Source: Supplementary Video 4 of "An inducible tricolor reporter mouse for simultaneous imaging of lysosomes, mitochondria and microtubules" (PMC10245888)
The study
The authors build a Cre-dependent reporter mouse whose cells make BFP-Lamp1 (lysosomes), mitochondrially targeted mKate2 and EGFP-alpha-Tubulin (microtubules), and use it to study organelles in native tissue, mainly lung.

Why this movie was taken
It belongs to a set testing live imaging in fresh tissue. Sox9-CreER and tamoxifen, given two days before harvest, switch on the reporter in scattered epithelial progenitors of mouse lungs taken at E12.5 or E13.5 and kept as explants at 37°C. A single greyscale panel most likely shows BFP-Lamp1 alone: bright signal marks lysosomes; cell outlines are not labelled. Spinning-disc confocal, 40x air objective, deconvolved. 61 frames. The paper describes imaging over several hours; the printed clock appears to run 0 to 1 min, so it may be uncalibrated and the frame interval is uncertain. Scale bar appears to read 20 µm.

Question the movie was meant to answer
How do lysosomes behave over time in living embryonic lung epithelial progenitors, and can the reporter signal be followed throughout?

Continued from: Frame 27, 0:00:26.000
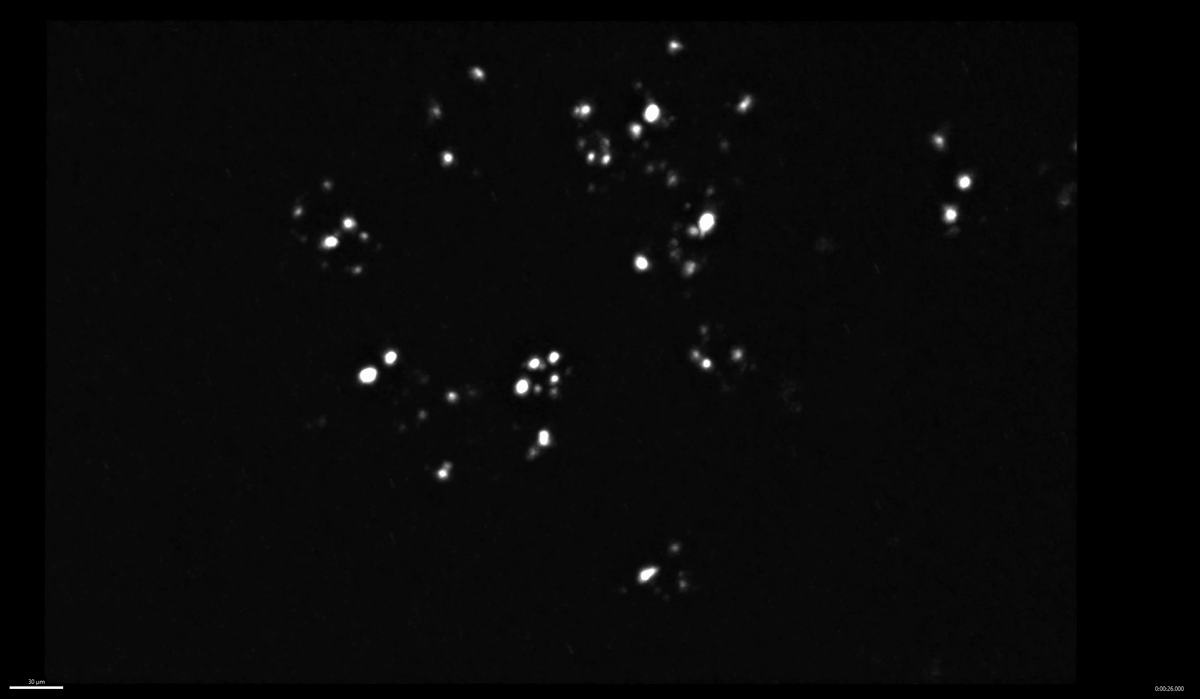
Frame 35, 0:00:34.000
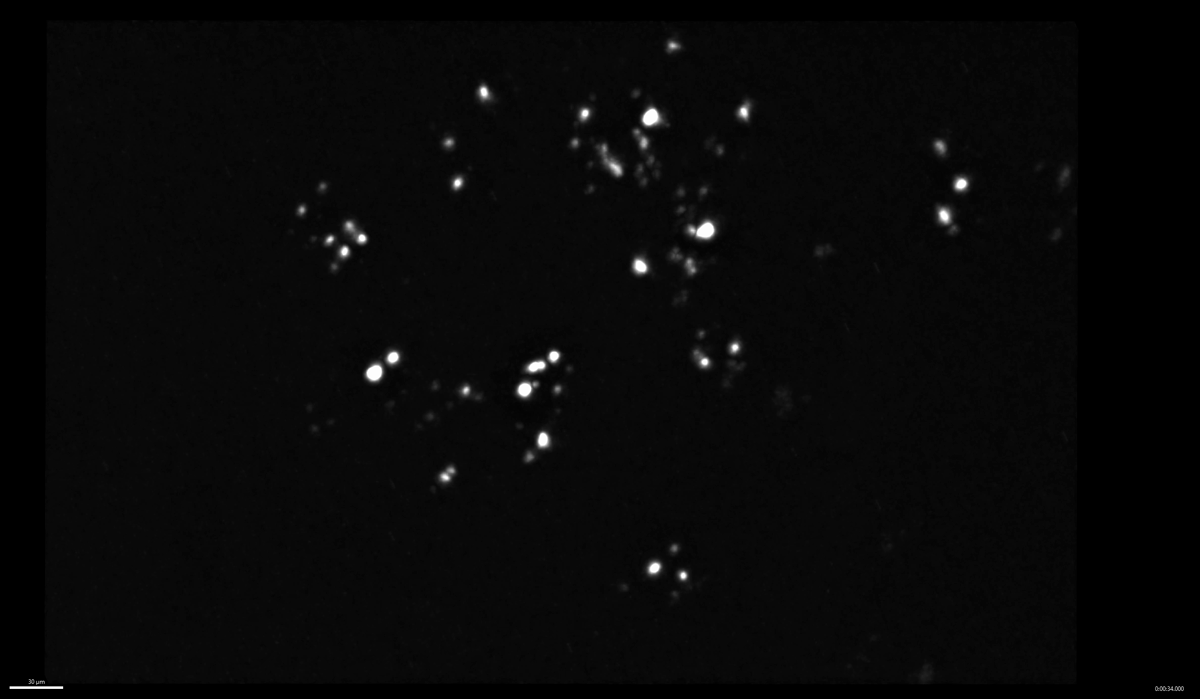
Docked lysosomes in these progenitors keep exchanging partners, some staying attached longer than others. In the central progenitor, a small punctum at the cluster's edge apparently moves to an upper large lysosome and remains there as a second lobe. That persistence favours tethering over a passing overlap; the lobes have not rounded into one, so fusion is not shown. The isolated lower lysosome stretches from its cell's pole into the cell body, and a distinct punctum then brightens on the opposite side of the likely nucleus. Release from a cluster fits this, though fission or entry into focus would look similar.

In the crescent-shaped cell, the bright body gives way to several similar puncta, through dispersal or a focus change. In the top-centre group, puncta spread and then line up as a short rod, compatible with a shared track or tubule.

Three lysosomes end displaced toward the presumed lumen: two in the hooked cell, one of them after reversing and streaking, and one in the narrow cell beside it. The hooked cell itself has shifted the same way, but its lysosomes moved about two to three times as far, so transport along the cell's long axis probably adds to the tissue movement.

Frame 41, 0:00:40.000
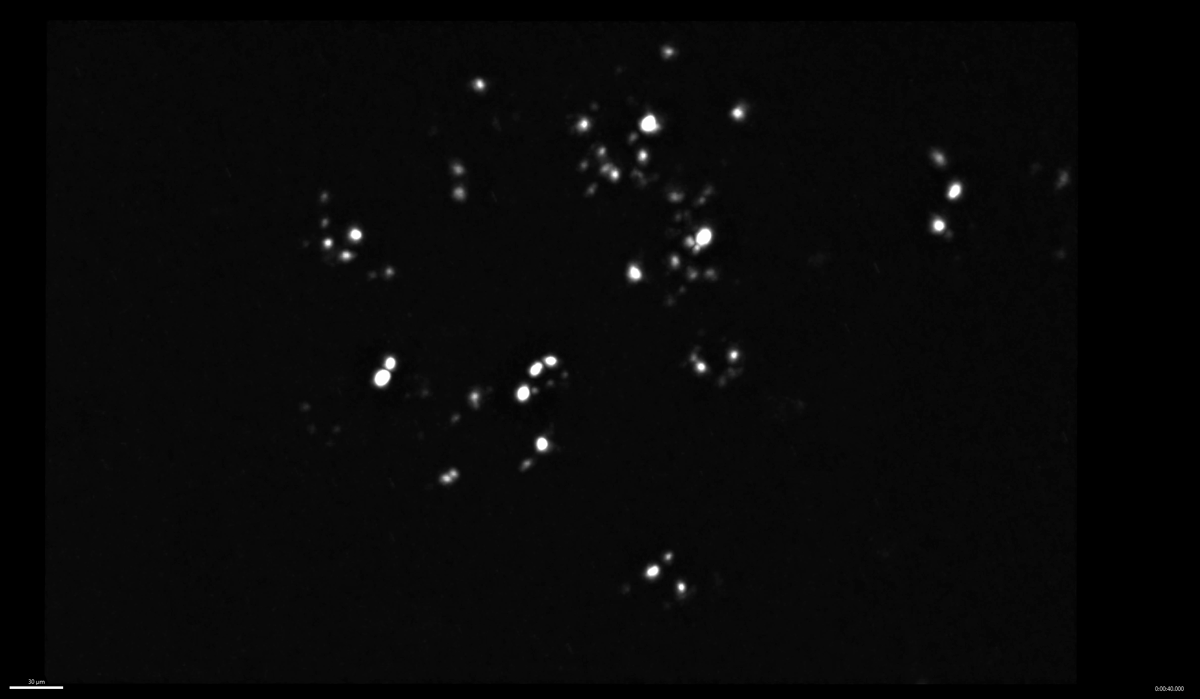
The central progenitor gives a better candidate for lysosome fusion: the docked lobe noted before draws in gradually, leaving one smooth oval body beside its still-separate neighbours. Fused membranes could relax this way, but one lysosome turning in front of the other would look alike. To the left, the large lysosome closes on the smaller one at the oval cell's pole until they appear to touch. Because they lie in adjoining cells, this is one lysosome approaching a cell boundary, not docking.

In the top-centre group, the short rod breaks almost at once into separate puncta, so it was probably a row of vesicles more than a tubule. The crescent-shaped cell regains a bright compact body, and dim puncta appear in its tapered inner process, briefly in a row, through transport toward the lumen or entry into focus. In the hooked cell, the two lysosomes come together in the inner process and dim abruptly while others stay bright, which suggests leaving focus, not bleaching. Slow tissue shift continues, too small to explain these rearrangements.

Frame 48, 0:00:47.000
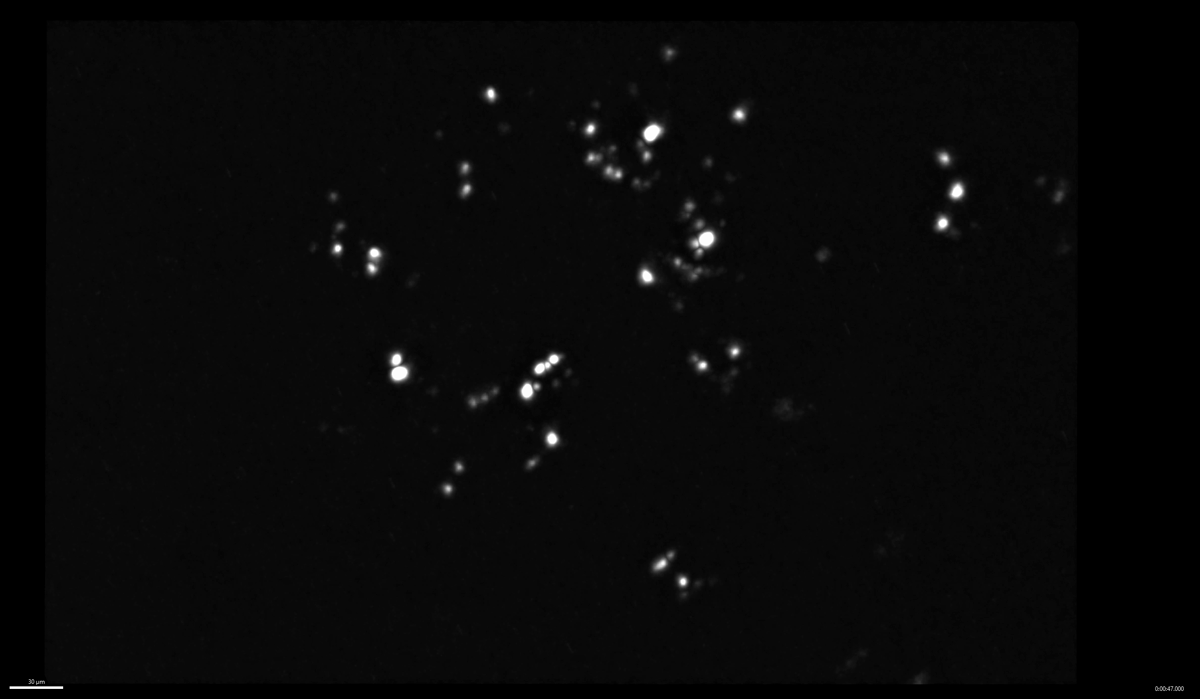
The tissue carrying these progenitors is deforming slowly, while their lysosomes keep moving inside it. Cells on the left of the ring shift inward, the hooked cell most, but right-hand cells move only slightly. Stage drift would shift all of them alike, so the epithelium or surrounding tissue is probably contracting or remodelling locally.

To the left of the central progenitor, the large lysosome moves farther inward than its own cell does and slides past the lysosome at the oval cell's pole. The pair therefore seems to pivot, but this is movement along the boundary between two cells, not a tethered doublet turning. In the central progenitor, a small lobe reappears on the upper oval body and then lies between it and its neighbour; this weakens the fusion reading, although a newly arriving lysosome would look the same.

The pair in the cell below separates again, this time gradually. Nearby, a dim body opens stepwise into a short row of puncta, as a loosening cluster would. In the crescent-shaped cell, the bright lysosome shifts to the base of the inner process and ends beside a dimmer one there, compatible with transport and docking.

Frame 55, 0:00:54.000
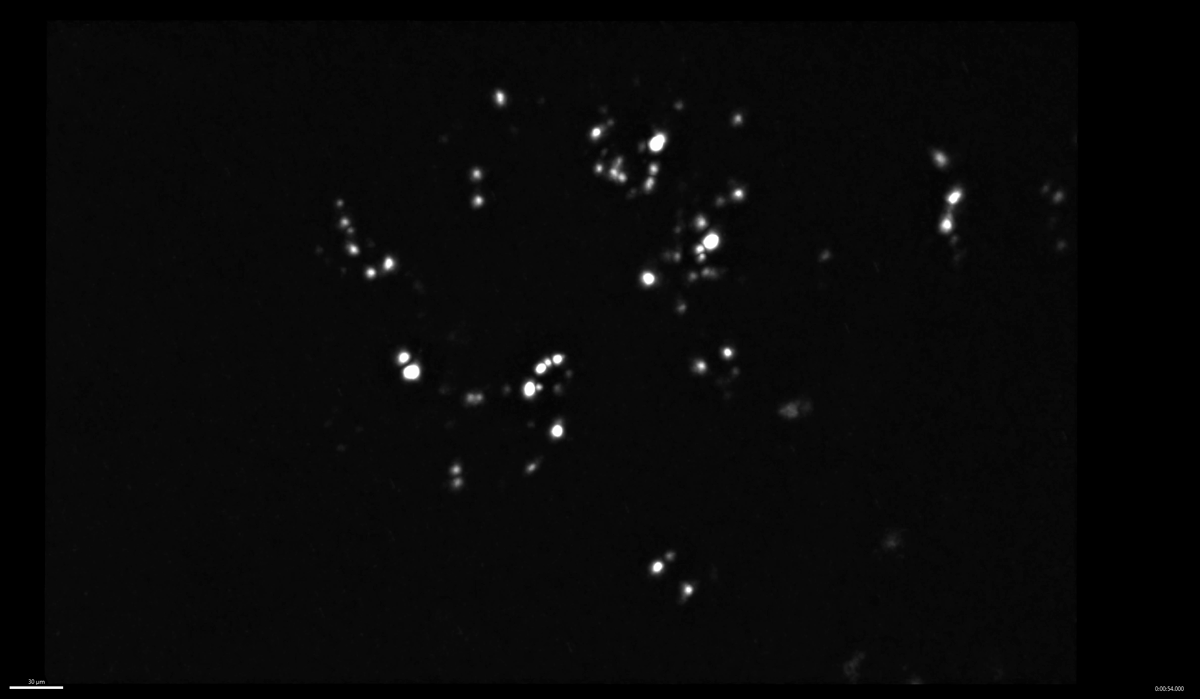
One lysosome makes the clearest long-range run so far. In a tall, narrow cell on the right of the upper arc, a bright body moves from the outer end to the inner end in about five steps, leaving a dimmer body behind, and then holds. The companion tubulin view shows one cell spanning the route, and the run covers about two thirds of its length (45 µm by the printed bar), along the cell's side past the likely nucleus. This run-and-stop pattern fits motor transport along microtubules toward the lumen. The cluster it stops near lies in the next cells, so docking with it is not implied.

In the central progenitor, the small lobe stays between its two neighbours throughout, so three docked lysosomes explain this row better than fusion. Contacts elsewhere reverse: the separated pair in the cell below closes gradually, the loosened dim row quickly compacts, and the crescent cell's lysosomes meet, part and string out into a chain leading into its inner process.

Left-side cells continue inward while right-hand cells barely move, supporting local tissue deformation. Some bodies dim and recover, which indicates focus changes; bleaching would not reverse this way.

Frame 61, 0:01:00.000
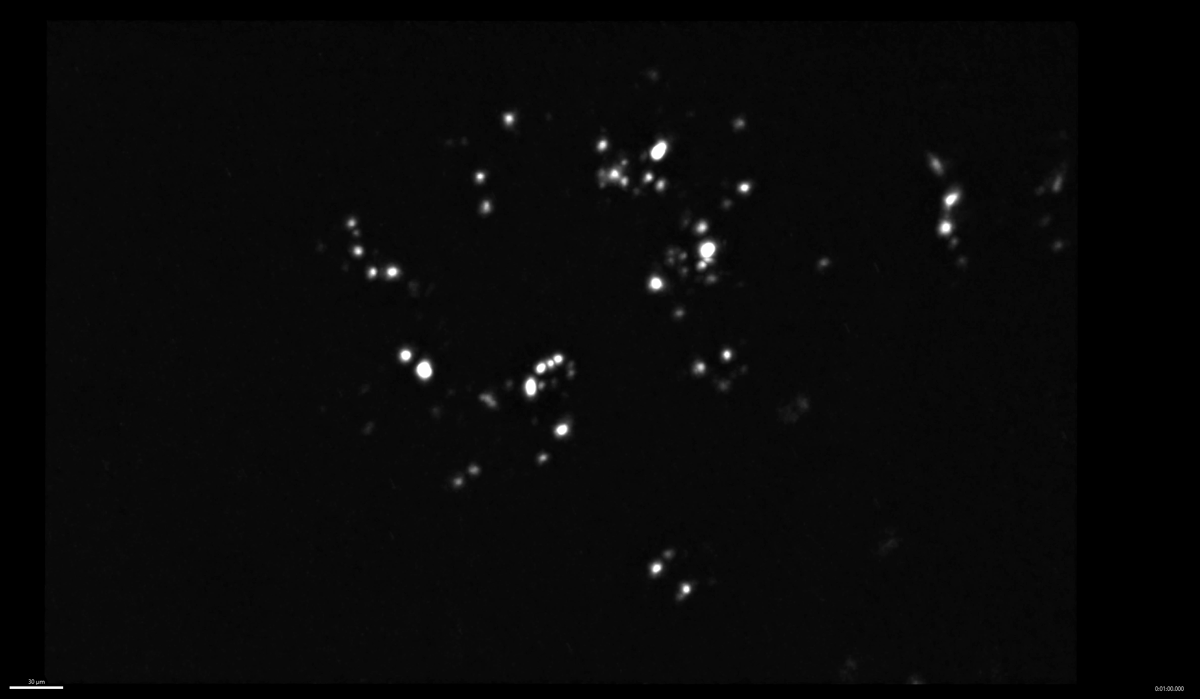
Lysosomes now lie mainly on the lumen side of several progenitors. In the crescent, hooked and top-centre cells and the tall narrow cell, most Lamp1 signal is in the inner half, whereas at the start it lay mostly in the outer half. In the narrow top cell, the lysosome slides inward and then jumps farther the same way in the last step. The cells did not move enough to explain this, so lysosomes probably travelled along their cells, in steps and pauses, although focus changes could contribute.

Left of the central progenitor, the large lysosome continues inward and leaves the oval cell's polar lysosome behind, as expected if the two belong to different cells. In the crescent cell, two lysosomes meet end to end, briefly look like one bar, then separate again, which argues against fusion. The central row again shows three lysosomes; its middle member vanished only momentarily, probably through a focus change. The dim pair in the cell below parts and reorients in one step.

The main bodies stay bright and traceable, and total displayed Lamp1 signal is still about 70% of its starting value, so the reporter can be followed to the end. Without a reliable interval or scale, transport speeds remain unproven.

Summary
Lysosomes degrade and recycle cargo while microtubule motors move them and membrane contacts bring them together; BFP-Lamp1 reports their position, not their acidity or activity. Companion channels show elongated reporter-positive cells arranged in a ring, probably around a bud's lumen. At 0:00 most Lamp1 signal in the upper arc lies in the outer half of each cell. Rearrangement is fastest in the first frames and slows by about 0:12. At 0:05 two large central bodies appear as one, but they resolve again by 0:09, so this was docking or overlap. Around 0:09 a lysosome probably crosses half of the hooked cell, and the isolated lower lysosome enters its cell body from a thin process. Groups loosen around 0:12–0:18, then partly regroup by 0:26. Between 0:48 and 0:52 one lysosome runs most of the length of a tall cell toward the lumen. From about 0:40, left-side cells shift inward. By 1:00 lysosomes in several upper cells lie mainly on the inner side. Clock times are probably not real elapsed times.

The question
The movie answers the question largely. The reporter can be followed throughout: displayed Lamp1 signal falls by roughly 30% early, then stays nearly level to 1:00, while the companion tubulin and mitochondrial signals fall below a third, although saturation could hide some Lamp1 loss. Lysosomes move individually, pause, reverse and make reversible contacts (0:05, 0:12, 0:54, 1:00). The movie does not establish speed: the interval is uncertain, and the printed 30 µm bar makes cells two to four times longer than the 20–30 µm reported in E12.5 lung explants (PMC8570695). Nor does it prove fusion, fission or motor transport, since small puncta cannot be matched reliably and content mixing was not tested. Progenitor identity comes from the driver.

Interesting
First, lysosomes shift from the outer to the inner side in several cells of the upper arc. Dynein-driven transport toward apically anchored microtubule ends could cause this, as could nuclei moving outward or a change in focal depth. I am fairly confident of the redistribution in these cells, but not of its cause; the central progenitor and its right-hand neighbours show no such steady shift. Three-dimensional imaging with apical and nuclear markers, and dynein inhibition, would test it.

Second, rearrangement slows sharply over the first dozen frames while cell outlines change little. Tissue settling, light exposure, or an altered interval could explain it. Confidence is high for the slowing, low for the cause. Repeating with lower light and recorded timestamps would distinguish these.

Third, large neighbouring lysosomes in the central progenitor stay close for long periods without lasting visible fusion. They may be tethered while fusion is limited, or simply crowded. Confidence is moderate for the association, low for its cause. Faster three-dimensional imaging with a dye loaded into one lysosome population would test content mixing. By contrast, the close pair to its left lies in two adjoining cells, so apparent contact alone is weak evidence for docking.

